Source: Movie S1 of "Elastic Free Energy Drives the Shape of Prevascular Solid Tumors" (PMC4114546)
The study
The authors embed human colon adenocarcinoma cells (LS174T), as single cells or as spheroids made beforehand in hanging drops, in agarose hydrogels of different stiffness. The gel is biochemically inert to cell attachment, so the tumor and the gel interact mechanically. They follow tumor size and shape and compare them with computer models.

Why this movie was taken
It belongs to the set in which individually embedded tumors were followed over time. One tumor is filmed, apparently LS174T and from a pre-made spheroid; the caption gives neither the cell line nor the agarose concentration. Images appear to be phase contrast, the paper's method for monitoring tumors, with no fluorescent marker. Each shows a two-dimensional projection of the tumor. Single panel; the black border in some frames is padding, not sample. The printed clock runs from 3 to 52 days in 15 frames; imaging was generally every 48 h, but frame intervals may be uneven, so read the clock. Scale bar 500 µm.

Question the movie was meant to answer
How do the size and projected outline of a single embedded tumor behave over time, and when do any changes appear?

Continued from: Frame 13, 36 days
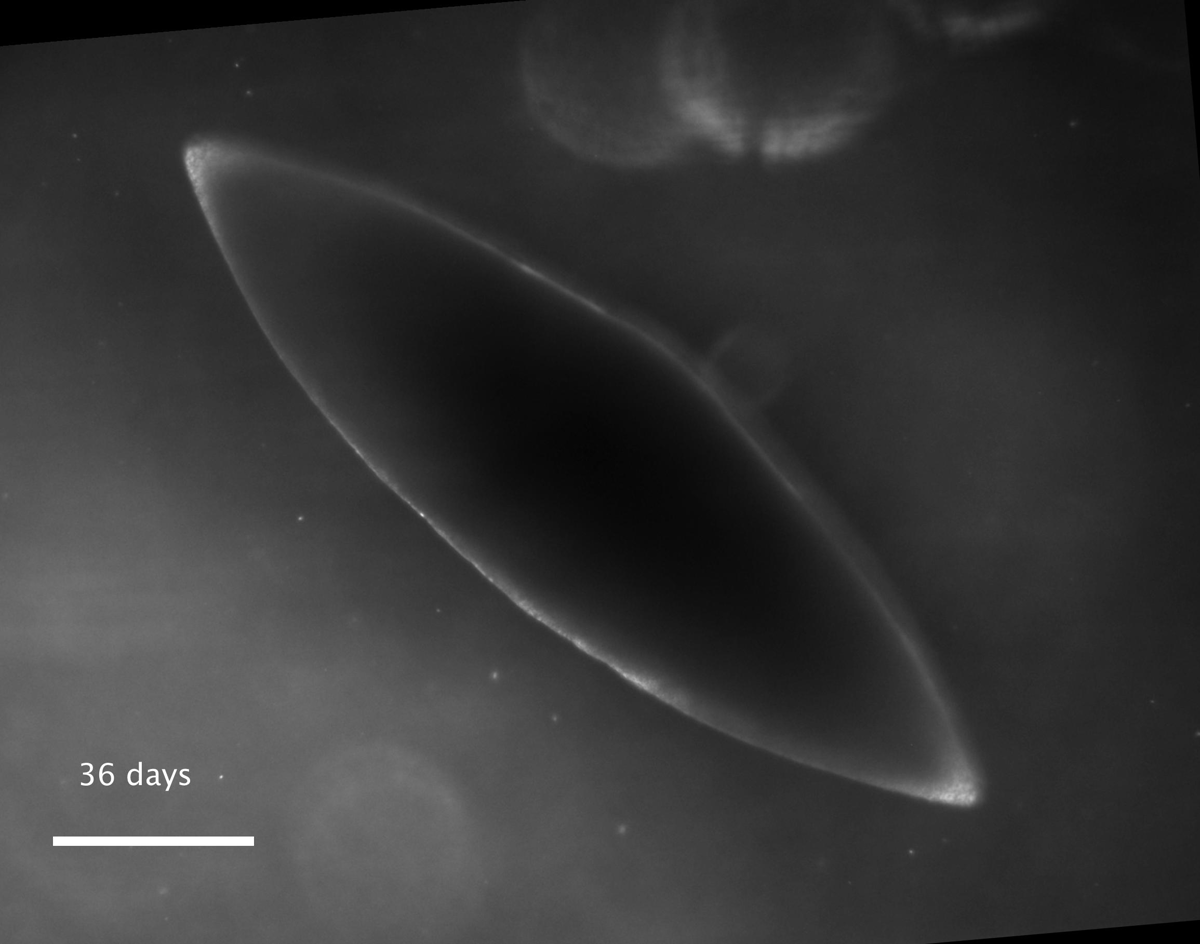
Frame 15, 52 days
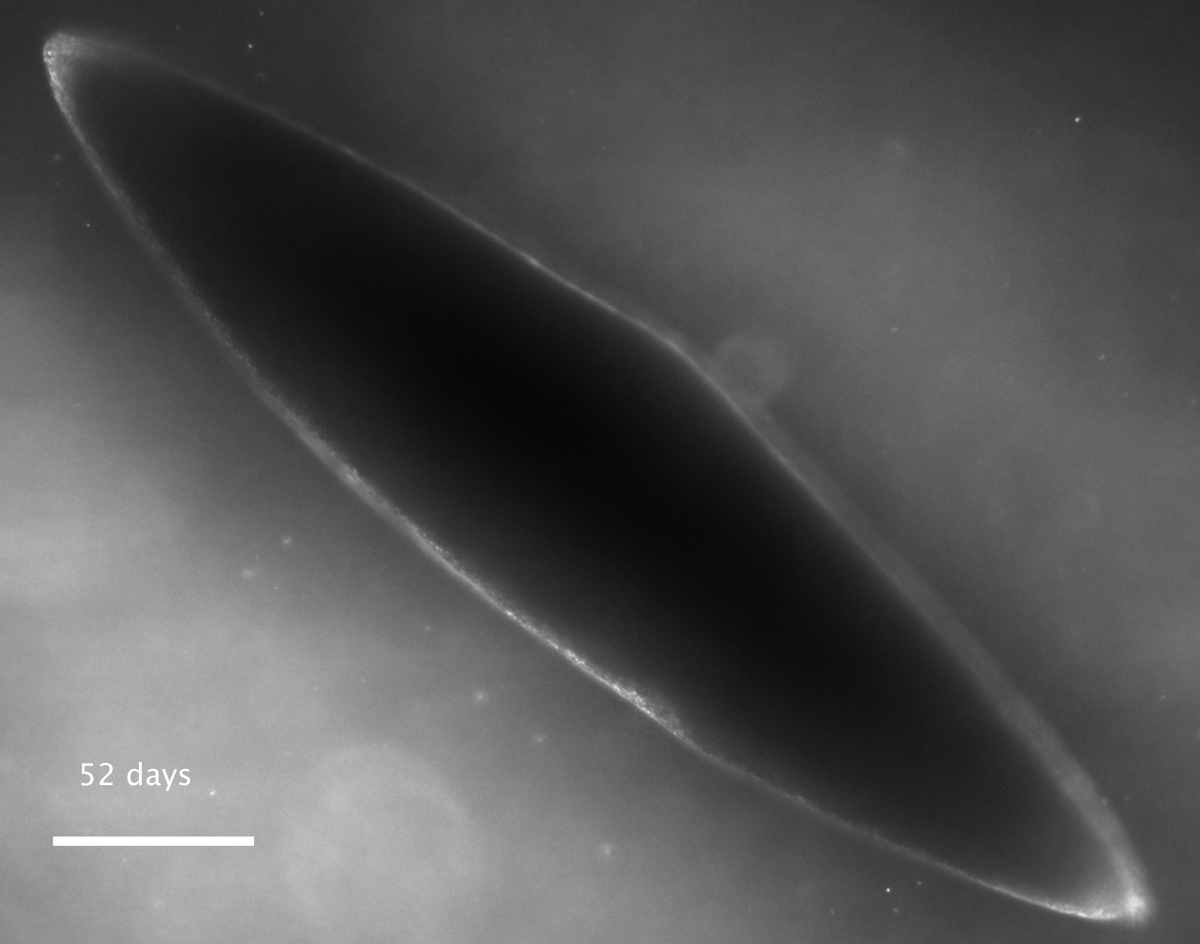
The tumor is still expanding against the gel, now almost entirely along its long axis. Length rises from about 2570 to 2730 µm at 39 days and 3500 µm now, while width gains only some 60 µm, from 725 to 785 µm. Length-to-width climbs from about 3.5 to nearly 4.5. Both tips still advance similarly, about 440 and 490 µm relative to gel spots.

Lengthening has eased to nearly 60 µm per day. Projected area grows 1.5-fold in 16 days, under 3% per day. Probably compressed gel resists the broad flanks while stress at the sharp tips keeps splitting it, with poor supply limiting net growth. In flattened agarose spheroids elsewhere, division was indeed reduced along the short axis, where gel stress was higher (PMC2645686). This movie shows neither gel stress nor cell viability.

The dark core now spans roughly 0.6 of the length, up from about 0.4, although illumination differs. The flanks barely spread, so the tumor has probably deepened along the line of sight, which would suit a disc seen edge-on better than a spindle. The old flank shoulder remains as a bend at mid-length. The edge stays continuous, so cohesion persists; the round form lost between 4 and 8 days never returned.

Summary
A cohesive carcinoma cluster, probably LS174T, multiplied inside agarose that it could grip poorly, so growth had to displace the gel. At 3–4 days it was compact and nearly round, though by 4 days a rounded mass and a crescent lobe could be told apart. Between 4 and 8 days, rapid net growth became directional: the main mass pushed out on one side to about 310 × 155 µm, leaving the lobe at the blunt end. By 14 days the lobe had been absorbed and the blunt end had sharpened too, forming a lens of about 775 × 325 µm that then lengthened at both ends.

The tumor reached 1230 × 450 µm at 19 days, 1900 × 610 µm at 27 and 3500 × 785 µm at 52, with its length-to-width ratio rising to nearly 4.5. No cells visibly scattered. Relative area growth slowed throughout, from roughly 30% per day in the first week to about 9% by 19–24 days and under 3% after 36. Probably the stressed gel split at the tips and cells filled the opening while resisting gel restrained the flanks. Planar cracks and flattened spheroids have been seen in agarose before (PMC2645686). A lower elastic energy of flattened shapes could also contribute. Poor supply to the core may have limited net growth. Gel stress, cracks, division and death were not seen.

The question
The movie answers clearly for this tumor's projected outline. Size increases throughout, without a plateau or shrinkage by 52 days. The outline changes from nearly round at 3–4 days to elongated by 8 days; the change begins somewhere between those images. Elongation holds near twofold at 10 days, two sharp tips are present by 14, and the ratio climbs to about 2.7 at 19, 3.1 at 27, 3.5 at 36 and nearly 4.5 at 52. The round form never returns.

For three-dimensional shape and cause the answer is only partial. A flattened disc seen edge-on and a spindle look alike here, but the companion movies favor a disc. Renderings of two other tumors look like a lens from the side and an oval or round plate from the face. Another filmed tumor first breaks out of its original cluster on one side, then keeps a nearly round outline and reaches about 2.4 mm across by 30 days, close to this one's 2.2 mm length at 31. It may be a similar shape seen face-on. Volume still cannot be calculated, and no gel concentration is given for comparison, so this movie cannot show what stiffness does.

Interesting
Early growth is one-sided, yet from about 14 days both ends lengthen at similar rates along nearly the same axis. A gel split may start on one side of the cluster, then spread around its edge and fix the axis. I am fairly sure of the pattern and unsure of the cause. Fluorescent beads in the gel with light-sheet imaging would reveal any split and the tumor's true depth.

Length rises by about 80 µm per day on average from 10 to 36 days, ranging from roughly 60 to 110 between images, then nearly 60 µm per day. This could reflect proliferation in a surface layer or gel fracture setting the pace. Confidence is high for the trend, low for the mechanism. EdU and hypoxia staining of sections, and cutting the gel ahead of one tip, would separate them.

One flank carries a step where the original lobe was absorbed. It softens to a shoulder and can be followed as a bend to 52 days, shifting from about three quarters of the way along the tumor to its middle. That is what roughly equal additions at two tips would do to an old mark near the starting site. Confidence is moderate, because the landmark grows soft. Bead displacement and clonal labeling would test this.

